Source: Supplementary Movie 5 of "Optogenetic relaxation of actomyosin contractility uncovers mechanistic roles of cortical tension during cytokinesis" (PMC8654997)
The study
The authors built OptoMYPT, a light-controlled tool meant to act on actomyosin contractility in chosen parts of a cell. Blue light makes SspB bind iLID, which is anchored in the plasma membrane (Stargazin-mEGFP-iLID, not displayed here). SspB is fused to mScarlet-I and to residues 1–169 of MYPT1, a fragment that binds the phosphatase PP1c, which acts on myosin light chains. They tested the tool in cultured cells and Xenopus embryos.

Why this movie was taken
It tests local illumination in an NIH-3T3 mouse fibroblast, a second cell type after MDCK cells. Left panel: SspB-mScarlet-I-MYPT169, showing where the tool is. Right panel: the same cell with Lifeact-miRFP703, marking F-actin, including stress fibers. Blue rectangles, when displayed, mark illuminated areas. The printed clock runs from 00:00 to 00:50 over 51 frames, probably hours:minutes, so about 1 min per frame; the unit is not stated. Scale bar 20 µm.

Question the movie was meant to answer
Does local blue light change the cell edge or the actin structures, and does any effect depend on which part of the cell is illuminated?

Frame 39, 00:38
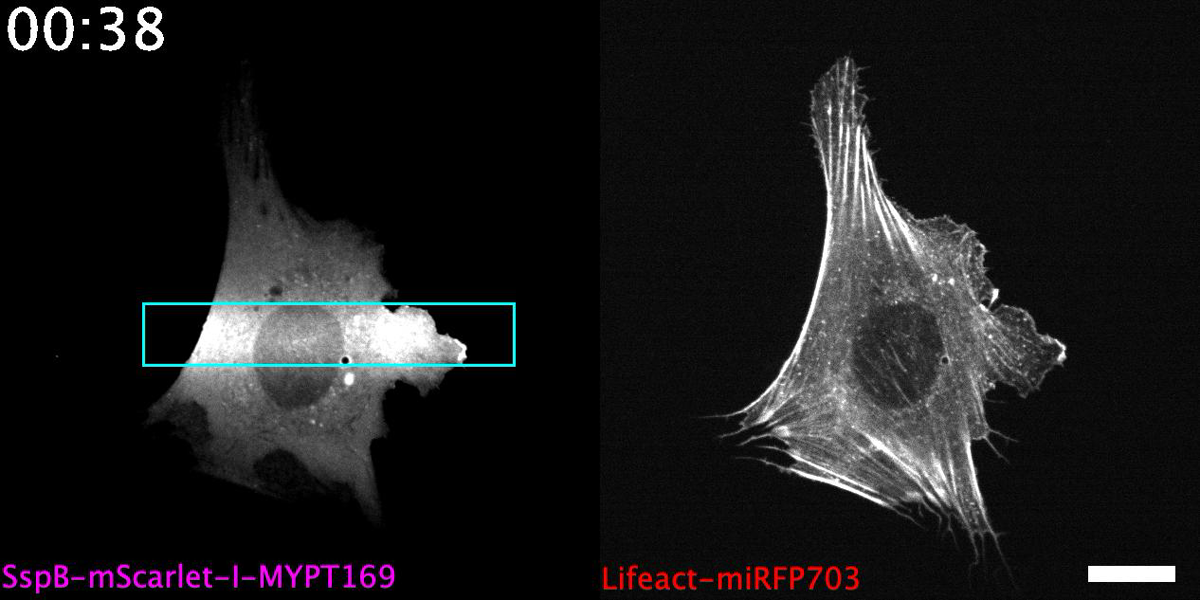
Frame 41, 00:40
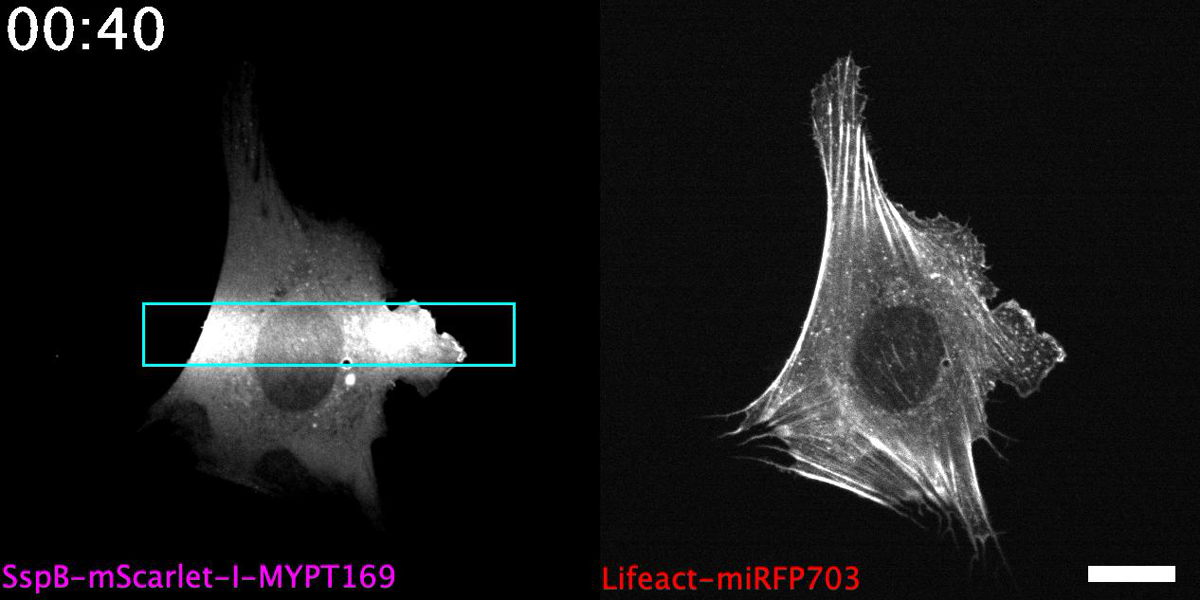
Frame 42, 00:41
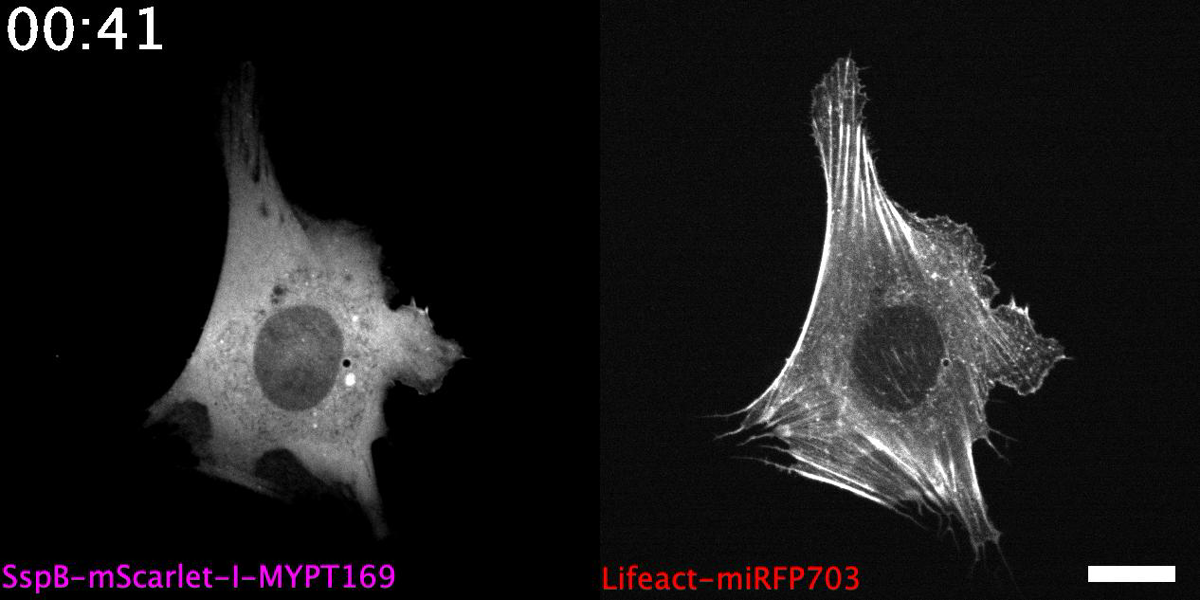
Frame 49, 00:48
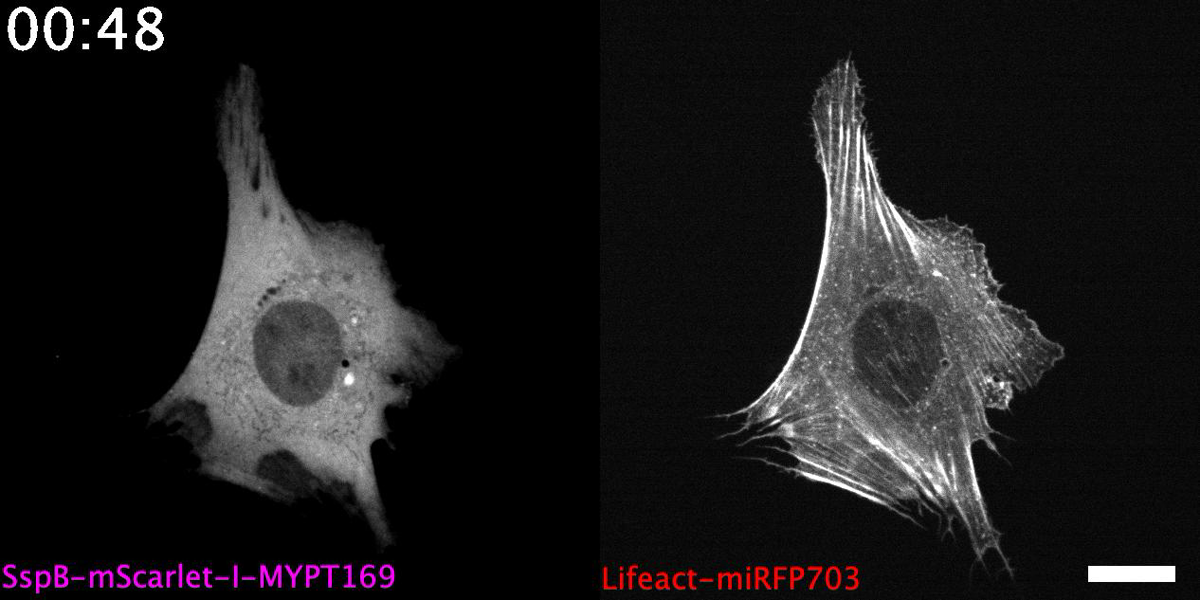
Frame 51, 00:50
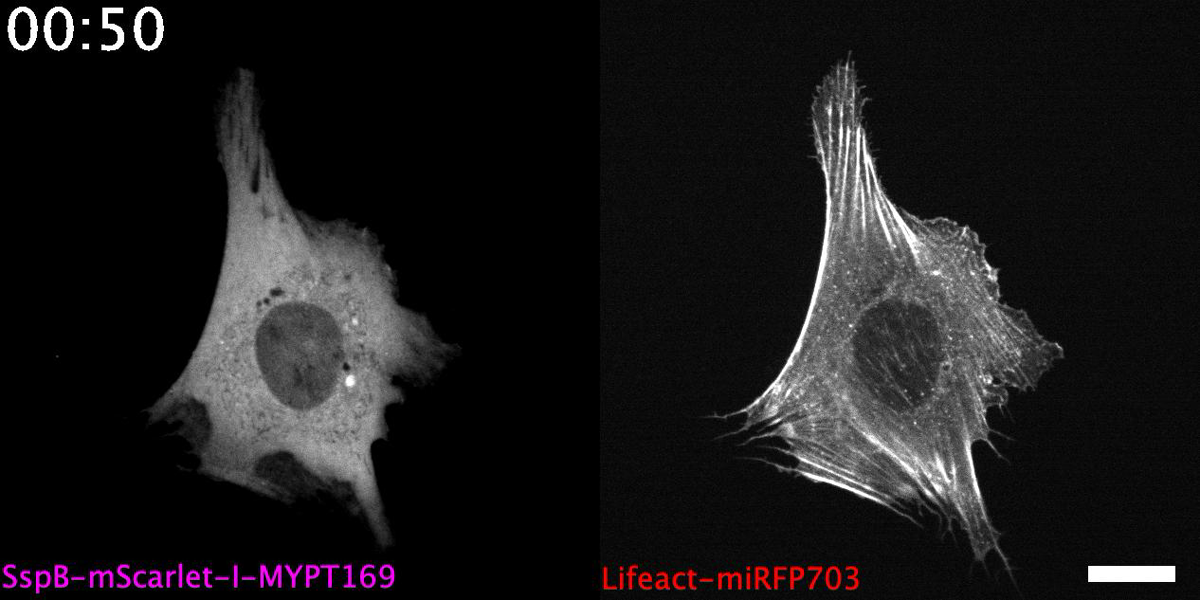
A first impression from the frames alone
The lobe outlasts recruitment: tool release is fast, but the shape does not reverse. Seen: most of the tool leaves the membrane within one frame at 00:41 and the rest by 00:42, yet the lobe keeps its reach and nearly all its area to 00:50. Known: spread area is usually held by adhesions, and myosin light chains can be rephosphorylated by kinases after a phosphatase leaves. Inference: a transient drop in tension lets the edge cross into a second stable state, perhaps because adhesions and bundles formed during illumination now resist recoil. Slow recovery of myosin phosphorylation could also explain it, since only about nine minutes follow release.

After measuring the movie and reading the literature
Light-made cell bulge stays after light off
In one fibroblast, after the light goes off the contraction-relaxing tool leaves the membrane within a few minutes, but the bulge that grew during the light keeps most of its area for the nine minutes filmed, as the authors already report for such protrusions.

What the film cannot settle comes first: it holds one fibroblast, one release and ten dark frames, with no marker of adhesions, force or myosin phosphorylation. It can show whether the shape lasted, not why.

The right flank of the cell, which carried a small ruffle, spread into a lobe during the first 11 minutes of light, from about 1,370 to 6,330 pixels, and then stopped growing. Light stayed on for another 18 minutes without further gain. So the shape was already stationary when the tool was released.

At light off the tool left fast. Its lobe-to-body ratio fell from 3.7 to 1.1 in one frame and 0.6 in two; the opposite lit strip was back at its pre-light ratio in a few minutes. Clipping of lit pixels makes the first drop a lower bound.

The lobe largely stayed. Box area fell 2.4-3.0% over ten frames at three thresholds. A stricter count, blind to a new ruffle below and filling at the neck, finds 89-90% of the newly covered ground kept. The edge crept in by about one micrometre and the bright rim dimmed. Ten-frame retention across release was 0.86; windows wholly in light gave 0.84-0.97, with 2 of 11 as low. An unlit lobe kept more, and an unlit lamellipodium that visibly collapsed kept only 0.39-0.54, so the measure can detect collapse.

The one other cell with a dark phase, the MDCK cell of Movie 2, lost 1.6% of its lit-zone area and kept 92% of new ground. That retention is nevertheless below all nine of its windows in light. Both cells therefore leave room for a slow retraction that nine or ten minutes cannot show.

The observation is right with that qualification. A second stable state is not needed: a spread, attached lobe that is no longer advancing would look the same, and delayed recovery of tension is also open. Both are inference.

The paper already says the protruding membrane was maintained in the dark, with a kymograph and the mean of twelve MDCK cells; single traces vary. Its supplement shows this very cell in the dark with the lobe still there. The remaining point of interest is a contrast: fibroblasts released from a Rho-kinase inhibitor retract at once, and Rac-driven lamellipodia promptly recede. These used other tools and cells, so the contrast is a question, not a result.

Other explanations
1. Recoil merely delayed, for example by slow rephosphorylation of myosin light chain: about 25%. For: nine minutes only, slight inward creep, lower retention after release in 2 of 2 cells. Against: ROCK-inhibitor washout in fibroblasts gives immediate retraction, and traction after optogenetic relaxation in MDCK is reversible; both are other tools. The movie's rim dimming does not measure myosin.
2. True bistability or hysteresis: about 5%. For: most of the shape outlives the cause. Against: same retention in light and in an unlit lobe; bundles already present in light; no pulse series.
3. Spontaneous lobe, so release is irrelevant: about 8%. For: an unlit upper lobe roughly doubled and lasted. Against: growth began with the light; the source reports 4 such cells as protruding (legend "representative of 4 cells"; their persistence is not stated).
4. Display, drift or threshold artefact: about 2%. Three thresholds agree and drift is stable.

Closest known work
PMC8654997 (source, opened): nearest. Persistence in the dark stated and plotted in MDCK (12 lit cells) and pictured in this 3T3 cell. Left as new: only our numbers for this cell and the slight inward creep.
PMC4766498 (opened): 30-min Y-27632 pulse in REF52 fibroblasts; protrusion, then immediate edge retraction on washout, radial stress fibres partly re-forming. Same idea, opposite outcome; whole-cell drug, not local phosphatase.
PMC4029798 (opened): PA-Rac1 lamellipodia in PC-3 cells promptly recede after light; other pathway.
PMC5309899 (opened): optogenetic RhoA up/down in MDCK; traction, stress fibres and focal adhesions reversible; forces, not edge area.
PMC5477492 (opened): traction returns to baseline after local RhoA activation.
PMC8896829 (opened): mechanical bistability in fly mesoderm after optogenetic actomyosin inhibition; tissue, not lamella.

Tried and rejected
Edge-slope reversal at release (+0.18 to about -0.35 px/frame): sliding windows show f40 is a local peak, and a similar slope (-0.39) occurs in light from f23. Fall in edge activity (446 to 366 px/frame): within SD of about 95, and most other regions also fall. Brighter core and more aligned fibres after release: ranges overlap those in light, so withdrawn. Later decline of tool in the lobe (0.60 to 0.45) as thinning: not separable from residual unbinding and bleaching. Bistability: not testable here.

